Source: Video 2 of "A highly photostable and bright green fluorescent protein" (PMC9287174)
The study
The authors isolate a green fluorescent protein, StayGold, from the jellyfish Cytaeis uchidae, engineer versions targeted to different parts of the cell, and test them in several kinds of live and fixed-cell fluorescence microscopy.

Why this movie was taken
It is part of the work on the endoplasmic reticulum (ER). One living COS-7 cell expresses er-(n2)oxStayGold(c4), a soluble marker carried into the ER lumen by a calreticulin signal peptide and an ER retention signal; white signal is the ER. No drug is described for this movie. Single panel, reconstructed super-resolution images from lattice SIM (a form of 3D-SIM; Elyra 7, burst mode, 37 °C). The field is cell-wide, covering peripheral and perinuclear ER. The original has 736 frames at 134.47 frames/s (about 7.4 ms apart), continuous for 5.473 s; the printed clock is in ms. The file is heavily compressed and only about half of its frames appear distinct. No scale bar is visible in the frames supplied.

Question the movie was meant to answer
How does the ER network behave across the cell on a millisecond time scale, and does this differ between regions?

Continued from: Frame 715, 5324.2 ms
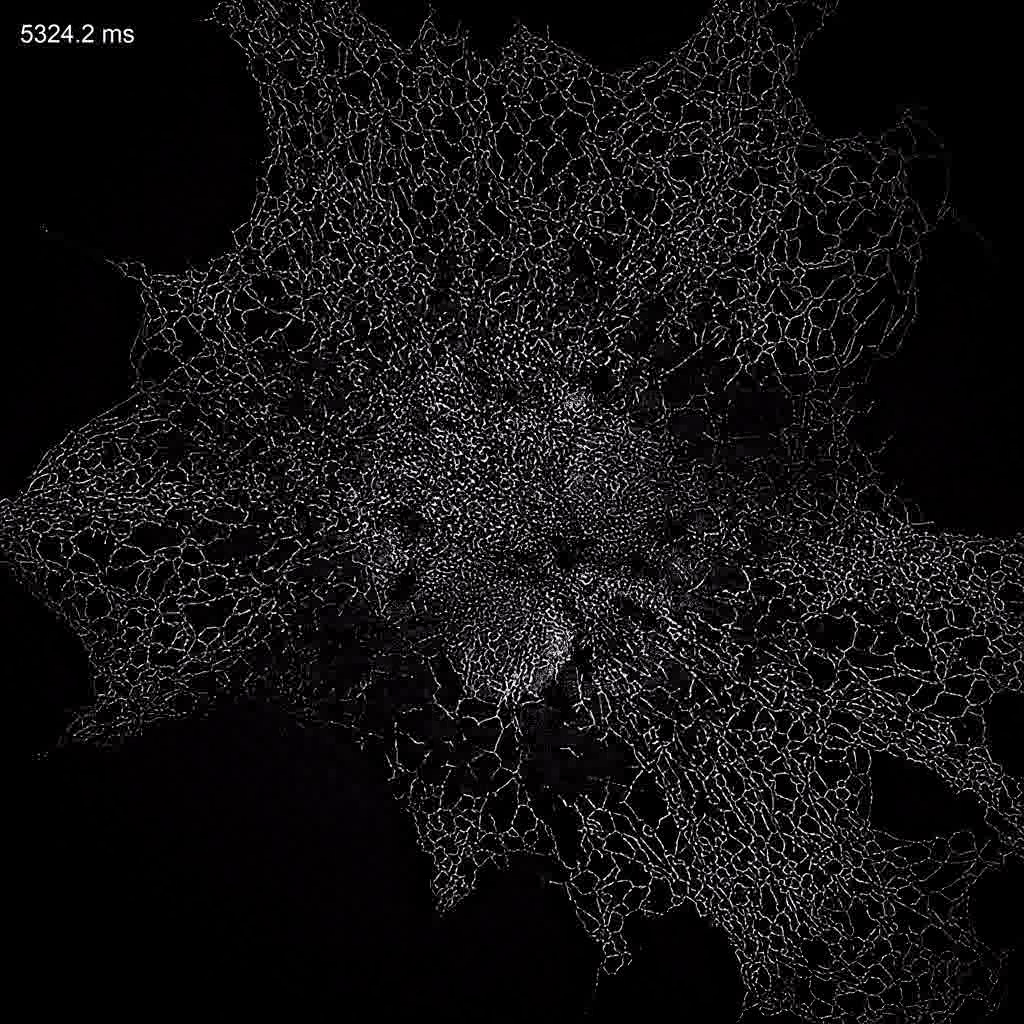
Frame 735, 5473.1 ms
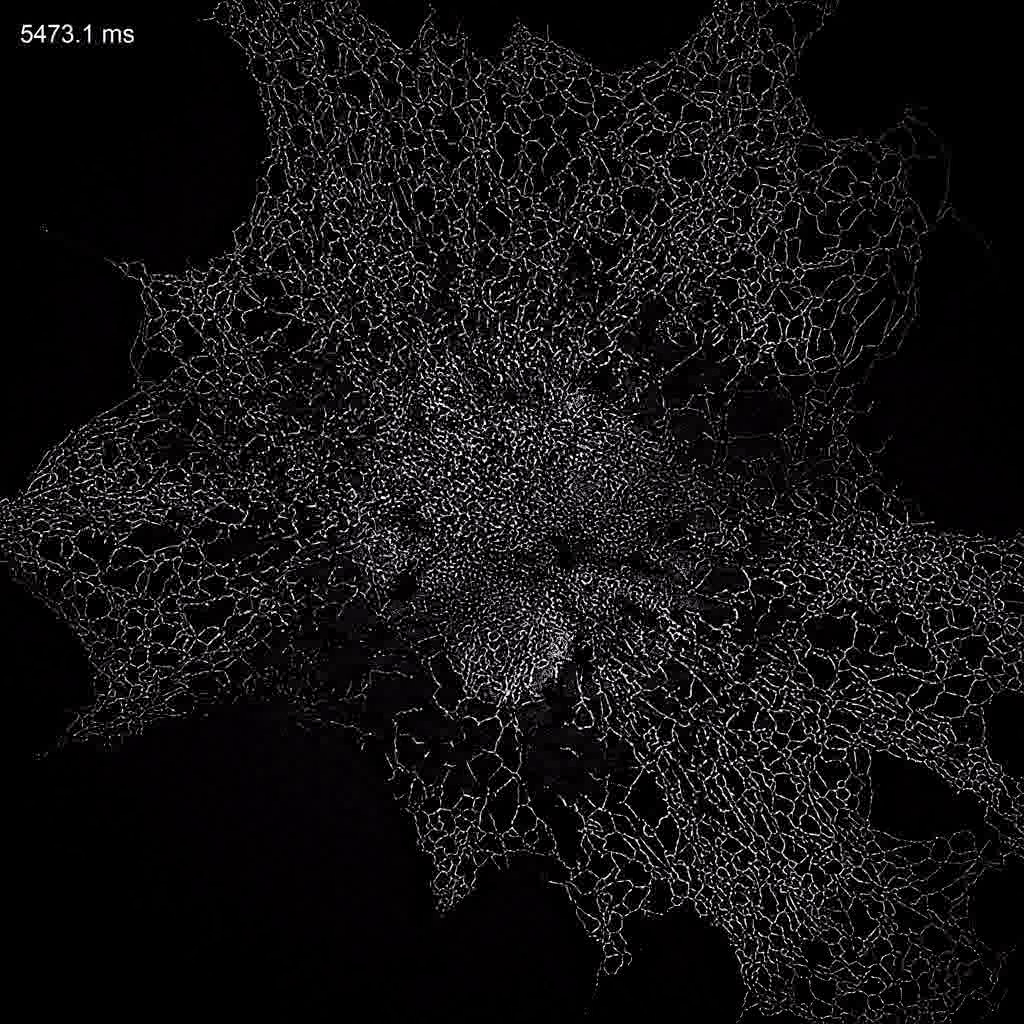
The ER ends the recording at 5.47 s with most of its peripheral polygons retained but several connections changed. Little is new in this last 0.15 s. The tubule that crossed the left-lobe polygon and the one that grew outward at the right margin both remain. The tubules beside the lower dome stay merged in the image, and the short strand at the left-margin notch remains a stub. The peripheral network therefore renews itself locally by growth, retraction and sliding within a few seconds, while its larger layout holds.

In the perinuclear ER, the lower dome and the central gap, now narrower than at the start, keep their positions. The fine central pattern changes over tens of milliseconds no more than a few percent faster than the peripheral pattern, and the dome is the steadiest region. Crowded tubules, perforated sheets or nuclear envelope may all contribute there, and unstable reconstruction may still shape single segments; imaging a fixed cell in the same way would set the noise level.

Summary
The ER is one continuous membrane compartment, and er-(n2)oxStayGold(c4) shows its lumen. In other work, reticulons curve the membrane into tubules, atlastins fuse them into junctions, motors and growing microtubules extend them, and membrane tension slides junctions and closes loops (PMC11494354). From 0 to 5473 ms, this COS-7 cell kept most of its peripheral polygons and the parallel tubules of the lower right lobe, but rewired locally. A three-way junction in the upper lobe lost an arm by about 1.4 s, and the space there became one wide polygon. At the left margin a tubule extended across a notch between about 1.3 and 2.1 s, and from about 3.7 s a short strand beside it retracted. A tubule grew outward at the right margin from about 2.8 to 3.9 s. In the left lobe another grew across a polygon from about 3.3 s, reached the far side by 4.3 s and was continuous at both ends by about 4.6 s, probably after fusing. Beside the lower dome, a straight tubule moved sideways from about 3 s, met a branched neighbour and formed one line with it near 5.1 s. The perinuclear dome and main gaps stayed in place; the central gap narrowed late in the movie.

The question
The movie answers this partly. Over tens of milliseconds both regions change only slightly: views 60 ms apart stay very similar in the dense centre and in the lobes (correlations about 0.91 to 0.94). Over seconds, tubules bend, extend, retract, slide and probably fuse. After about 4.3 s, 5 to 17% of tubule length in six peripheral patches lay more than about one imaged tubule width from any earlier tubule, against 1 to 6% after 0.13 s. Regions differ, but not as fast centre against still periphery: over 5.2 s the lower dome kept most of its pattern (correlation 0.60), the densest centre resembled the lobes (0.44), and the upper lobe and the ring around the dense mass changed most (0.35 and 0.39). These values compare patterns, not membrane speeds, and dense and sparse ER are not strictly comparable. True millisecond motion is not settled, because burst mode reuses raw exposures in neighbouring images and adds no real time resolution (PMC7901338), and heavy compression smooths fine changes.

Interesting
First, ER tubules run parallel along the lower right lobe and toward the left tip, while other lobes hold open polygons. Microtubule bundles may align them. I am sure of the alignment but only moderately sure of the cause; imaging microtubules together with the ER, then depolymerising them with nocodazole, would test it.

Second, the right-margin and left-lobe tubules each crossed about a polygon's width in roughly a second, along straight paths. Motors sliding membrane along existing microtubules, or attachment to growing tips, could pull them. I am sure that they grew, but not what pulled them; the speed in each case, measured with a scale and with microtubules and EB3 labelled, would help separate these mechanisms.

Third, straight and branched tubules beside the lower dome met and came to form one line over about two seconds. Sliding of a new junction would zip them together, but overlap in depth would look the same. I am sure of the sideways movement and unsure of fusion; volume imaging, and the same imaging after atlastin loss, would test it.

